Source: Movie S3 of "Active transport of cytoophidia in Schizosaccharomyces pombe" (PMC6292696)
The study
Cytoophidia are micrometre-sized filamentous structures without a membrane, formed by the metabolic enzyme CTP synthase (CTPS). The authors film and track single cytoophidia in living Schizosaccharomyces pombe cells and test whether and how the cytoskeleton and motor proteins affect their behaviour.

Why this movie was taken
It is one of a set comparing control cells with cells in which a part of the cytoskeleton or a motor was perturbed. From the file order this is the cell treated with 10 µM latrunculin A (LatA) for 30 min before imaging to disrupt actin filaments; no condition is printed in the frames. CTPS is fused to YFP and expressed from its endogenous promoter; the bright signal, shown in grey, is CTPS-YFP. Single panel, one fixed focal plane, 32°C. Images were acquired about every 0.256 s for 5 min, but the movie keeps fewer frames (about 2.56 s apart, from the printed clock, 0 to 299.520 s). The scale bar is unlabelled, probably 2 µm as in the paper's figures.

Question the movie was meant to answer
How does the cytoophidium behave over 5 min in a cell treated to disrupt actin filaments?

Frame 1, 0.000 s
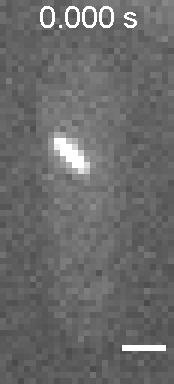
This fission yeast cell has packed much of its CTP synthase, the enzyme that makes CTP from UTP, into one compact cytoophidium, while a faint diffuse CTPS-YFP haze along the rod-shaped cell probably marks enzyme that remains unassembled. In other work, CTPS tetramers stack into filaments that bundle laterally into these membraneless structures, and assembly is thought to tune enzyme activity or store the enzyme. The bundle here is a single straight rod about 2 µm long, if the bar is 2 µm. It lies oblique to the cell's long axis, toward one side and nearer one end. CTPS-YFP alone cannot show whether it is cytoplasmic or nuclear; fission yeast can have cytoophidia in both compartments.

A structure this large should diffuse slowly in crowded cytoplasm, so active forces could matter. Normally, formin-built actin cables run along the cell and carry type V myosin cargo, while actin patches drive endocytosis. LatA binds actin monomers and blocks polymerization, so after 30 min these dynamic arrays should be largely lost, though actin is not labelled here. The movie therefore probes whether the cytoophidium still moves, turns and holds together without them. This frame shows that an intact bundle is present after treatment, but says nothing yet about its motion.

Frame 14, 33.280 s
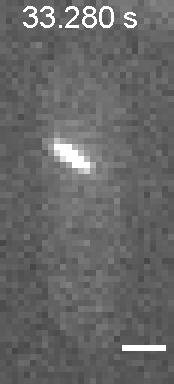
The cytoophidium stays almost in place over these 33 s and only pivots slightly. Its centre shifts by no more than about one pixel (roughly 0.3 µm), while the rod tilts by perhaps 10° to lie more across the cell. The turn is small and uneven, with both ends moving only about a pixel, so I read it as a slow wobble rather than steady rotation. Nothing here resembles a sustained run along the cell.

A free 2 µm rod in water would reorient within seconds, so the surroundings are strongly restraining this one. Crowded cytoplasm might be enough, but a nearby organelle, the cell edge or a tether could also hold it. Weak thermal motion probably explains the wobble, although residual active stirring is possible. Loss of actin-driven motion would fit, but needs comparison with control cells.

The bundle keeps its straight shape and approximate length, so it shows no sign of breaking up under the treatment so far.

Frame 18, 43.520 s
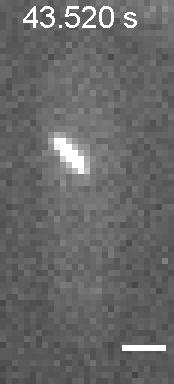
The cytoophidium now swings back the other way, turning roughly 12° toward the cell's long axis in 10 s and undoing its earlier tilt. The angle steepens gradually rather than in one jump, while the rod's centre shifts by only about 0.15 µm. The bundle is therefore turning about its middle, with its two ends moving in opposite senses. That argues against a firm clamp along its length or a tether that makes one end a fixed pivot, though a looser attachment near the middle remains possible.

The reversal supports a wobble over continuous rotation. Thermal motion in crowded surroundings could probably produce a turn of this size, and a few same-direction steps do not prove a motor. Microtubules, which LatA should not directly remove, or a shifting organelle could also nudge it.

Its straight shape and nearly unchanged length suggest it turns as a stiff unit, mostly within the focal plane.

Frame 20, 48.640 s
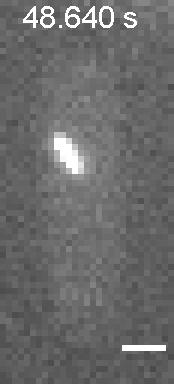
The cytoophidium keeps swinging the same way, turning perhaps another 10° toward the cell's long axis. It barely moves over the first 2.5 s, then makes most of the turn in the next 2.5 s. This halting pace looks more like intermittent jostling than a steady motor-driven turn, but one step cannot separate thermal kicks from weak active nudges by microtubules or moving organelles.

The motion is lopsided this time. The end facing the cell interior shifts sideways by about one pixel (0.3 µm), while the end closer to the cell side hardly moves. That weakens my earlier reading of a turn purely about the middle. The outer end may be more confined, perhaps by the cell edge or a neighbouring organelle, although a pixel-sized difference cannot establish a tether.

The bundle stays straight, similar in length and essentially in place. In this presumably actin-depleted cell, it still reorients but makes no directed run.

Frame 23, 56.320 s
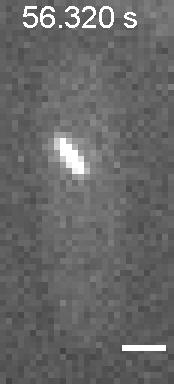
The cytoophidium stops its swing toward the cell's long axis and drifts slightly inward, away from the cell side. The net shift is only about 0.1 µm over 7.7 s, and the angle changes by no more than two or three degrees. Most of the shift comes in the first 2.5 s, when both ends edge inward together. The rod then barely moves, so it has slipped as a unit rather than pivoted. A step this small looks more like passive jiggling in crowded cytoplasm than hauling by a motor, though it is not far above the limit of measurement.

The outer end took part in the first slip but finishes less than 0.1 µm from where it started. That is too little to tell a loosely restrained end from a free one, so a tether there remains unproven and a loose cage around the whole bundle would fit equally well.

The bundle stays straight and similar in length, so this stiff CTPS assembly seems to keep its integrity under the presumed actin loss.

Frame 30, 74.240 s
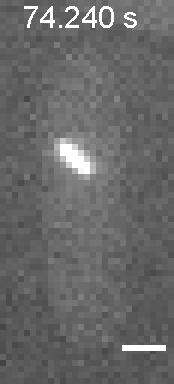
The cytoophidium reverses again, turning roughly 10° away from the cell's long axis over 18 s and undoing most of its earlier swing. The whole rod also drifts about 0.2 µm toward the cell interior, and that drift begins first: in the first 2.5 s the outer end slips along the cell, away from the nearer end, with almost no turning. The inner end then edges inward by about 0.2 µm by 66 s and supplies most of the turn. The angle afterwards only fluctuates by a few degrees.

This second reversal strengthens the wobble reading. The rod keeps revisiting similar angles, as thermal motion in crowded surroundings probably would make it do over so short a time. If this is free rotational diffusion, the swings so far imply a drag roughly a thousand times that of water. For comparison, particles only 40 nm wide in fission yeast cytoplasm were fitted by a mean viscosity about 40 times water (PMC10027447), so so large a bundle seems hindered more strongly. Returning toward earlier angles could reflect elastic surroundings, but chance reversals would look the same, and microtubule or organelle nudges remain possible.

The CTPS bundle stays straight and about equally long, so it still turns as a stiff unit.

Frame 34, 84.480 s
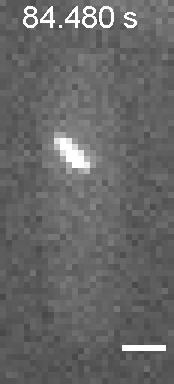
The cytoophidium edges toward the nearer cell end and the cell side, slipping mostly along its own length by about 0.25 µm in 10 s. The outer end advances first, within about 2.5 s, and the inner end follows more gradually, with much of the slip coming in the last step. The rod leans a few degrees further across the cell until about 79 s, then swings back to finish close to its starting angle, perhaps slightly steeper.

Lengthwise slipping would suit passive motion, because a slender rod meets less drag along its axis than sideways, especially in crowded surroundings. One small step cannot rule out a brief push from a microtubule or organelle. The outline of the cell in the CTPS-YFP haze stays in place to within about 0.1 µm, so the bundle has moved within the cell rather than with it. The step does not grow into a run. The bundle remains straight and similar in length.

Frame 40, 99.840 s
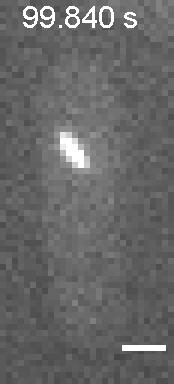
The cytoophidium reverses again, turning roughly 10° toward the cell's long axis while its centre stays within about a tenth of a micrometre. Most of the turn comes between 87 and 92 s. The inner end shifts about 0.15 µm back toward the cell side, then the outer end moves inward and toward the nearer cell end by a similar amount. The new angle then holds, with only a small slip toward the nearer cell end by 97 s.

The two ends move in opposite senses, which again favours turning near the middle and argues against either end being a fixed pivot. The turn is about the same size as the earlier swings and opposes the last one, so rotation is not accumulating in one direction. Thermal motion in crowded surroundings would probably do this, although brief nudges from microtubules or organelles remain possible.

The bundle stays straight and unbroken. It looks slightly shorter, by about 0.1 µm; with one focal plane, a small tilt out of focus is as likely as any loss of CTPS.

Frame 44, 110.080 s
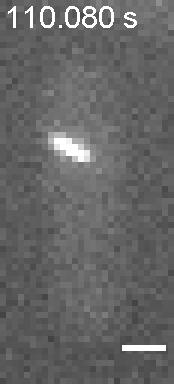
The cytoophidium reverses once more, but with a bigger swing. It turns roughly 25° away from the cell's long axis in 10 s, far more than undoing its previous turn. Both ends move together from the start: the outer end edges about 0.2 µm toward the cell side by 105 s while the inner end shifts a similar distance inward and toward the nearer cell end. The turn slows until about 107.5 s, then both ends make another step of about 0.2 µm. The centre shifts by about 0.2 µm toward the nearer cell end, so this is mainly turning with a little travel.

The wider swing means any cage around the CTPS bundle allows more rotation than the earlier 10° turns suggested. Thermal motion occasionally gives a large excursion, so drag need not have fallen. Still, microtubules or a moving organelle could have pushed it, and one swing cannot distinguish these.

The rod remains straight and regains its apparent length, which favours a brief out-of-plane tilt over CTPS loss as the cause of its earlier shortening.

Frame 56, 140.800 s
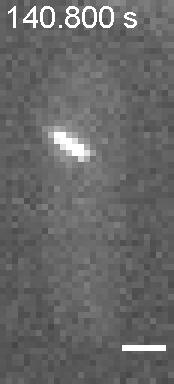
The cytoophidium only partly swings back, recovering about a quarter of its large turn by 141 s. It hovers for nearly 20 s, rocking by several degrees, then pivots to about 10° nearer the cell's long axis by 133-136 s and eases back a few degrees by 141 s. The outward swing took about 10 s, whereas most of it still stands 30 s later. Such uneven pacing fits random thermal reorientation. A quick push followed by very slow relaxation would look similar, so a microtubule or organelle nudge remains possible, but there is no prompt recoil to suggest a stiff elastic tether.

The outer end does most of the moving, edging about 0.2 µm toward the nearer cell end, while the inner end hardly shifts. Earlier the inner end sometimes moved more, so neither end looks like a permanent anchor.

Small steps have meanwhile added up. The rod's centre now lies about 0.55 µm nearer the cell end than it did at 74 s, while the outline of the cell has not moved that way. This is slow wandering rather than a run in this presumably actin-depleted cell. The CTPS bundle remains straight and unbroken.

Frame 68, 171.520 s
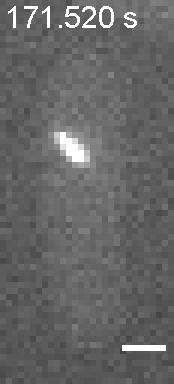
The cytoophidium turns a further 10° or so toward the cell's long axis, but with a reversal on the way, and it still lies about 10° short of the angle it held before the large outward swing. It eases over slowly, reaching its steepest by about 156-161 s as the inner end moves about 0.15 µm. In the next 2.5 s it tips back outward by about 8°, nearly cancelling that progress, and stays there until about 169 s. It then returns to the steeper angle by 171.5 s.

A minute after the large swing, the return is thus incomplete and uneven. Weak elastic confinement could draw a rod back slowly, but the loss of ground at 164 s is more like undirected thermal wandering, and one recovery cannot separate them. Microtubule or organelle nudges also remain possible.

The centre stays within about 0.15 µm of its place at 141 s, so there is still no transport in this presumably actin-depleted cell. The CTPS bundle remains straight; its slight apparent shortening probably reflects a small out-of-plane tilt, as CTPS loss is not evident.

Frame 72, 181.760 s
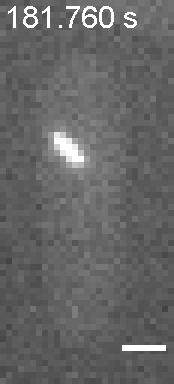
The cytoophidium turns little over these 10 s: it holds its angle to within a few degrees while sliding sideways toward the cell side by about 0.2 µm. The slide is spread across the interval, with the clearest steps in the first 2.5 s and the last 2.5 s. The inner end moves a little more steadily, and the outer end makes most of its outward move after about 179 s. With both ends finishing displaced the same way, the rod has moved slightly as a unit without turning appreciably.

The contrast with the 25° swing made earlier in a similar time shows how uneven its motion is. Random thermal motion naturally mixes still periods with larger excursions, but occasional nudges from microtubules or organelles would too. The sides of the cell stay in place, so this is motion of the bundle within the cell. The CTPS bundle stays straight and unbroken, still with no directed run.

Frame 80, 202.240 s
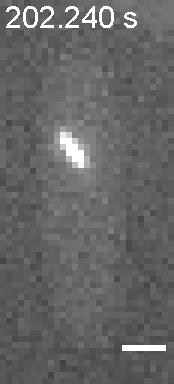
The cytoophidium ends its quiet spell and turns roughly 10° further toward the cell's long axis over 20 s. It first leans back by a few degrees at about 184 s. Then the inner end slips about 0.2 µm away from the nearer cell end by 189 s, and the outer end moves inward by a similar amount between about 192 and 200 s, after which the angle roughly holds. Because the ends move in separate steps, the rod's centre also shifts inward by about 0.2 µm.

Only now is the rod back at the angle it held before its large swing, about 90 s after that swing. It has returned to that angle without clearly passing it, so elastic surroundings with a very slow recoil cannot be excluded. The return was halting and included steps the wrong way, however, which thermal wandering explains without any restoring force, and microtubule or organelle nudges could also contribute. The CTPS bundle remains straight and similar in length, with no directed run.

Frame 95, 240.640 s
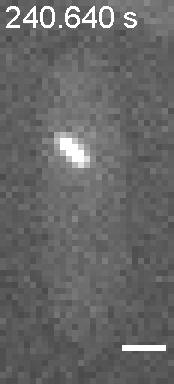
The cytoophidium reverses again, turning roughly 10° away from the cell's long axis over 38 s and undoing most of its last turn. It first edges inward by about half a pixel (0.15 µm) by 210 s. The outer end then returns toward the cell side by 215 s, and the lean deepens in small, uneven steps. Meanwhile the rod slips back and forth along its length by no more than about a pixel, without net travel.

This return fits thermal wandering over a limited range of angles in crowded or loosely confining surroundings, as a steady driver would be expected to keep turning it one way. Occasional microtubule or organelle nudges remain possible. Without actin-based transport, if LatA has worked, the bundle still moves locally but makes no run.

By 241 s the rod looks slightly shorter and broader. A small tilt or shift out of focus probably explains this, with no evident breakage or loss of CTPS.

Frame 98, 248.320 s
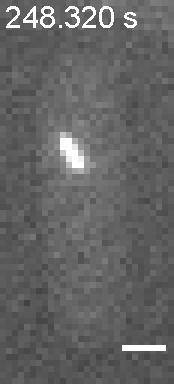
The cytoophidium swings back toward the cell's long axis by roughly 10-15° in under 8 s, undoing a lean that had taken 38 s to build. The turn proceeds in three steps of similar size without a real pause. The inner end moves about 0.3 µm in all, mostly away from the nearer cell end, while the outer end edges inward by about 0.1 µm. The centre shifts by about 0.1 µm.

The large swing near 110 s was fast away from the axis and slow to return; here the fast turn is toward it. With no consistently fast direction, repeated one-way pushes followed by slow relaxation look less likely. Random thermal turning in crowded cytoplasm fits better, although microtubules or organelles nudging from varied directions remain possible.

The rod also looks slimmer and slightly longer again, supporting a brief tilt or focus shift at 241 s over loss of CTPS.

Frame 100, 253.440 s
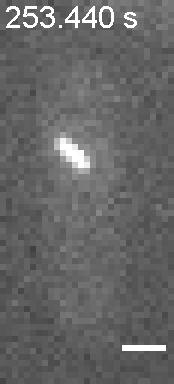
The cytoophidium reverses at once, turning about 14° away from the cell's long axis in 5 s and undoing all of its last swing. Most of the turn, about 10°, comes in the first 2.5 s, when the outer end edges about 0.15 µm toward the cell side and the inner end moves a similar distance inward. The second 2.5 s adds only a few degrees. With the ends moving in opposite senses and the centre almost still, the rod again turns near its middle.

Two quick turns in opposite directions, back to back, mean a single pull with a preferred direction is not enough. Thermal turning would produce such reversals without changing the drag, and an elastic pull back is possible. Antagonistic or shifting nudges from microtubules or organelles could also do this. The CTPS bundle stays straight and unbroken, with no run along the cell.

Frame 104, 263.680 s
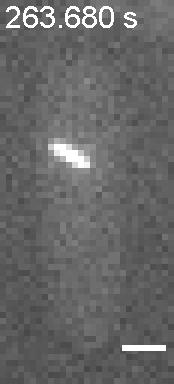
The cytoophidium keeps turning the same way, leaning another 15–20° away from the cell's long axis over 10 s. It first slips slightly away from the nearer cell end with little turning. The lean then builds over the next steps: the inner end edges about half a pixel (0.15 µm) toward the nearer cell end, and the outer end finally moves about one pixel (0.3 µm) toward the cell side. The centre shifts by less than about a pixel.

With the preceding turn, the rod has swung roughly 25–35° in 15 s, passing the lean it had at 241 s. Elastic recoil to that earlier angle therefore cannot explain the whole swing. A run of same-direction steps can arise thermally, but it also leaves room for a sustained nudge from microtubules or an organelle, since LatA should remove only actin.

The CTPS bundle stays straight and similar in length, reorienting widely without travelling along the cell.

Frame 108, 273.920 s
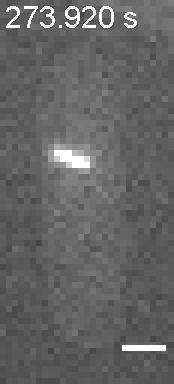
The cytoophidium leans roughly another 10° away from the cell's long axis, but not as a smooth continuation of its last swing. It first nearly holds its angle for about 7 s, gaining only a few degrees by 271 s. Around then it slips about 0.1 µm away from the nearer cell end, and most of the net turn follows in one step by 274 s. Overall, the outer end moves about 0.3 µm along the cell while the inner end finishes within about 0.15 µm of where it began.

This pause weakens my earlier suggestion of one sustained nudge, since a steady push should keep the rod turning. Thermal wandering readily gives such stop-start motion, although repeated brief nudges from microtubules or organelles remain possible.

The CTPS bundle now lies largely across the cell, still straight, unbroken and similar in length, and there is still no directed run.

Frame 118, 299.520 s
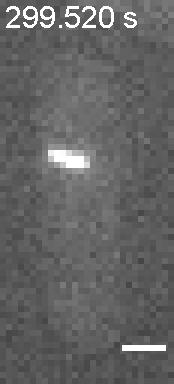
The cytoophidium settles into a small wobble while lying largely across the cell. It leans up to about 10° further from the long axis by 292 s, then recovers much of that by 299.5 s. The rod also slips roughly half to one pixel (0.15 to 0.3 µm) toward the cell side. Its brief dimming and slight shortening near 292 s then reverse, so a small tilt or focus shift is more likely than loss of CTPS.

Over the five minutes, the CTPS bundle has turned back and forth repeatedly and stayed straight, with no directed run along the cell. If LatA worked, this local motion does not need dynamic actin filaments, nor does keeping the bundle intact over this period. Thermal motion in crowded or loosely confining surroundings remains the simplest explanation, but microtubule or organelle nudges are not excluded. Whether losing actin reduced its travel can only be judged against control cells.

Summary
CTP synthase in this cell is packed into one straight bundle about 2 µm long, beside a faint diffuse pool. In other work such bundles form from stacked CTPS tetramers. Without a membrane, the bundle's own contacts must hold it together.

The bundle pivoted back and forth, unevenly, for the whole movie. Swings of about 10° dominated until about 100 s, then a swing of about 25° came by 110 s and took about 90 s to reverse, in halting steps. The bundle came closest to the cell's long axis at 248 s (about 30° from it), then turned in stages to lie largely across the cell by 274–300 s (72–82°).

Small shifts added up to about 0.55 µm toward the nearer cell end between 74 and 141 s, and were undone by 300 s. The cell outline did not move with it, so this was motion within the cell. The bundle never visibly broke or bent.

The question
Over 5 min the cytoophidium stays intact, reorients through about 50°, wanders over about 0.7 µm along the cell and makes no sustained run; its fastest move is about 0.3 µm in 20 s. Comparing 0, 74, 141, 248 and 300 s shows this. Its movement grows in proportion to time, in both position and angle, as expected for a random walk.

The paper's companion movies, one cell each, look different. In the solvent control the cytoophidium covers about 4 µm and at best travels 2.4 µm in 20 s; after microtubule disruption it covers about 5 µm. Without the myosin Myo52 it covers only about 1 µm, with no long run. Turning is not reduced here: the control rod stays within about 30°. Loss of actin therefore seems to remove travel along the cell but not local motion or short-term integrity. In other work Myo52 is a major carrier of cargo along actin (PMC8015250), which fits actin-based transport. Actin is unlabelled, and single cells cannot give the size or reliability of the effect.

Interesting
First, what remains looks passive. The ratio of turning to travel is within about two- to threefold of that expected for a free rod this size, and neither levels off over tens of seconds, so the loose-cage idea is not needed. The implied drag, roughly a thousand times water, far exceeds the mean of about 40 times fitted for 40 nm particles in fission yeast (PMC10027447). The bundle may feel obstacles that small particles slip past, or be weakly held. In that study, removing actin and microtubules barely changed particle diffusion, so a stiffer cytoplasm is an unlikely reason for the lost travel. Confidence is moderate from one track; displacement curves from many full-rate movies would test it.

Second, the sampled angles stay on one side of the long axis, and the bundle never flips. Free rotation at this rate would typically cover 40–110° in five minutes, so the observed 50° needs no barrier. Longer 3D imaging with nuclear-envelope and cell-edge markers would show whether one exists.

Third, the bundle shortens slightly, from about 1.85 to 1.7 µm, besides brief dips near 241 and 292 s that reverse. Tilt, focus, bleaching or modest subunit loss could each contribute, and the saturated signal cannot tell them apart; balanced exchange would also be invisible. Photobleaching half the bundle would reveal exchange, and z-stacks would separate tilt from real shortening.

